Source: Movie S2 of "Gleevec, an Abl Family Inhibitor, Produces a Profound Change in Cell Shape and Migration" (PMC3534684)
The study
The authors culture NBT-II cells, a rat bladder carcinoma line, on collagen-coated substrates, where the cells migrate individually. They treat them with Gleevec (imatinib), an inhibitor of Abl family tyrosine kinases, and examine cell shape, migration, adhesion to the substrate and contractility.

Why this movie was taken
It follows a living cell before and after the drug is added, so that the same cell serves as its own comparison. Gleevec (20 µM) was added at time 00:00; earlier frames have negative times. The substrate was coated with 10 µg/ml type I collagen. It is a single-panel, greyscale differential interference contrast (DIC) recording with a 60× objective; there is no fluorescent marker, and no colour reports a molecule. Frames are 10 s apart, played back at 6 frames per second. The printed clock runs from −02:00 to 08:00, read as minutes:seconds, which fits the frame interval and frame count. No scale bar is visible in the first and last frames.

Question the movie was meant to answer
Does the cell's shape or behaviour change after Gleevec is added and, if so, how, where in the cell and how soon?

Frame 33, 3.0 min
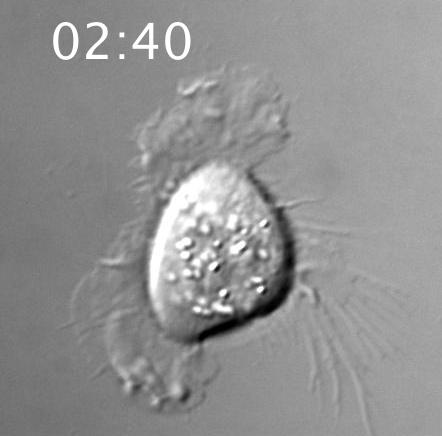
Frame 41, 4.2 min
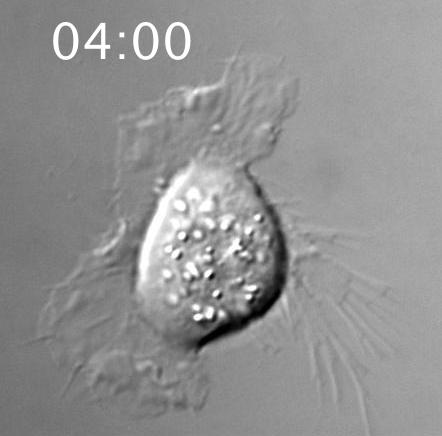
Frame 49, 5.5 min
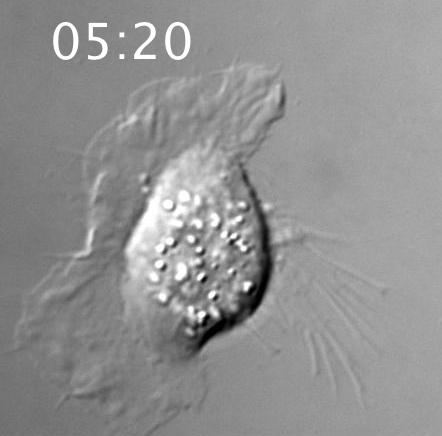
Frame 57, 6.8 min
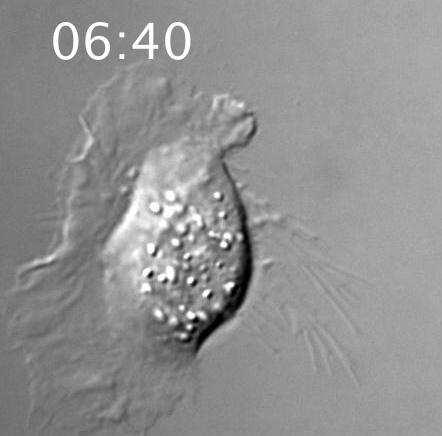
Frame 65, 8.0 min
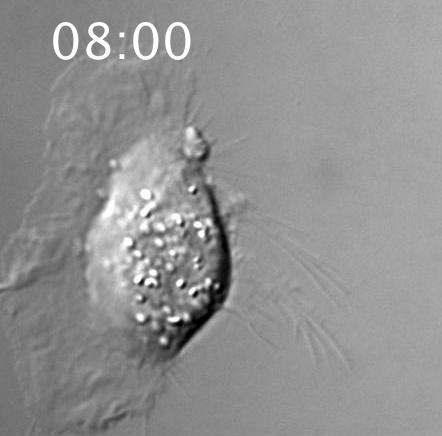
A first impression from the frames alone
After the drug the cell spreads first into its own concavity rather than outward from the lobe tips. Seen: the first sustained sheet (about 01:40) comes from the cleft side of the smaller lobe. The second (from about 03:10) comes from the cleft side of the larger lobe. The two meet by about 05:20 while the larger lobe's far shoulder stops, crumples and collapses. The main net gain is along the direction of travel, and the transverse end at the far shoulder is lost. Before the drug the same cleft was deepening. Inference: the drug may not simply raise protrusion everywhere. It may remove something that kept the concave leading midline quiet, such as an edge under contractile tension or a zone of weak adhesion, so that two lobes become one broad front. Alternatively, two competing fronts may have coalesced by chance. The background does not say where spreading should begin.

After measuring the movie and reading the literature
Two front lobes merge; the cleft fills late
In the one cell filmed during drug addition, two front lobes join into one sheet, but the lasting new spreading begins at the outward front of one lobe and the top of the other about as early as at the cleft side, the cleft's floor and far flank move later, and the one untreated cell that opened a similar cleft also refilled it.

The decisive experiment is missing: S2 is one cell, with no vehicle addition, and no second treated two-lobed cell was filmed at this rate. What can be tested is the order of events in that cell, and whether an untreated cell refills a cleft.

The first reader saw several things correctly. The cleft deepened before the drug (19 px). The two lobes were joined by about 05:20, and the upper lobe's far shoulder stalled and collapsed. An early sheet does include the cleft-facing flank of the lower lobe.

The claim of concavity first does not hold in this cell. Over six mask settings, the lower lobe's outward front started at frame 26, its cleft flank at frames 26-27, and the top of the upper lobe, a convex end away from the cleft, at frames 26-28. That last veil is faint but visible. The lower part of the cleft floor followed at frame 30, the upper part at 34-39 and the upper lobe's cleft flank at 39-43; kymographs put the upper-lobe sheet slightly earlier. Of the area gained in frames 27-35, 24-44% lay inside the previous convex outline, so most was outward.

Some measurements favour the first reader. The lower cleft flank ties with the tip within a frame. In frames 17-27, before the broad sheets, 45-76% of the smaller gain was inside the outline, and by frame 35 more than half of the small concavity was filled. Pre-drug shares overlap these and depend on threshold, so they do not show a change.

In Movie S1, the one untreated DIC cell loses its midline lamella, becomes two-lobed, then grows a sheet out of the cleft while one lobe is left behind. A second untreated cell, in S5, had no cleft to refill. So a quiet midline is not a fixed property of untreated cells, but one case gives no rate. In S3, one of two treated cells filled a shallow notch.

Mechanism is untested here. Relief of tension fits poorly with the paper, where the drug raises RhoA and traction, control myosin is scarce at the front, and lamellae often fragment when Rho or ROCK is also blocked. Relief of weak adhesion remains possible. The paper already reports that protrusions usually merge into one lamella.

Finally, contrast and fibre position jump at the addition card, so rates before and after cannot be compared. The merger is real and already reported; concavity-first is not supported; a drug-specific bias toward cleft flanks is open but unlikely on present evidence.

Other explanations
1. Cleft opening and refilling as a drug-independent cycle. FOR: 1 of 1 untreated two-lobed cell does it (S1). AGAINST: in S1 the refill is a fresh midline sheet with the lower lobe cut off, not two widening sheets meeting; S5 shows no example. About 0.4 for the cleft filling alone (compatible with the best explanation), 0.15 for the whole response.
2. First reader: drug removes tension or weak adhesion that kept the midline quiet. FOR: early lower cleft flank; concave edges crawl less in epithelial gaps (PMC12527913). AGAINST: most of the floor and the upper flank move later; S1 refills without drug; the paper finds RhoA and traction raised, control active myosin near nucleus and rear with little at the front, and lamellae that often fragment when Rho or ROCK is blocked in addition to Gleevec. Weak adhesion relieved by the drug is not excluded, as the paper finds adhesion raised. About 0.07.
3. Addition artefact (medium flow, refocus, re-registration). FOR: contrast and fibre jump at the splice. AGAINST: sheets start about 90 s later while fibres hold within about 1 px. About 0.05.

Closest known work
Nearest: PMC3534684 (source, opened): same cells and drug, protrusions merge into one lamella. Left over: only the order of edge segments in one cell, which favours no new rule.
PMC3086868 (opened, passages): keratocyte shape set by adhesion and myosin, with protrusion waves at high adhesion; no Abl drug, no lobe merging in the passages read.
PMC3914813 (opened, passages): a stabilised lamellipodium takes over and protrusion can spread laterally; theory.
PMC12527913 (opened, passages): convex edges crawl, concave edges purse-string; cell sheets, not single cells.
PMC3237434 (not opened; search abstract only): paxillin restricts lamellipodia to corners.

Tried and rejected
Whole-cell masks include retraction fibres; replaced by leading-side masks. Control mask contaminated by clock and filopodia, so S1 rests on frames and kymographs. Phase correlation on the smudge and left background rejected (cell entry; possible camera-fixed pattern). Threshold test showed inside-hull share is setting-dependent and high before f27, so I now rely on onset order; my earlier single onset of f36-37 for the whole cleft floor was too late, as its lower part starts at f30.

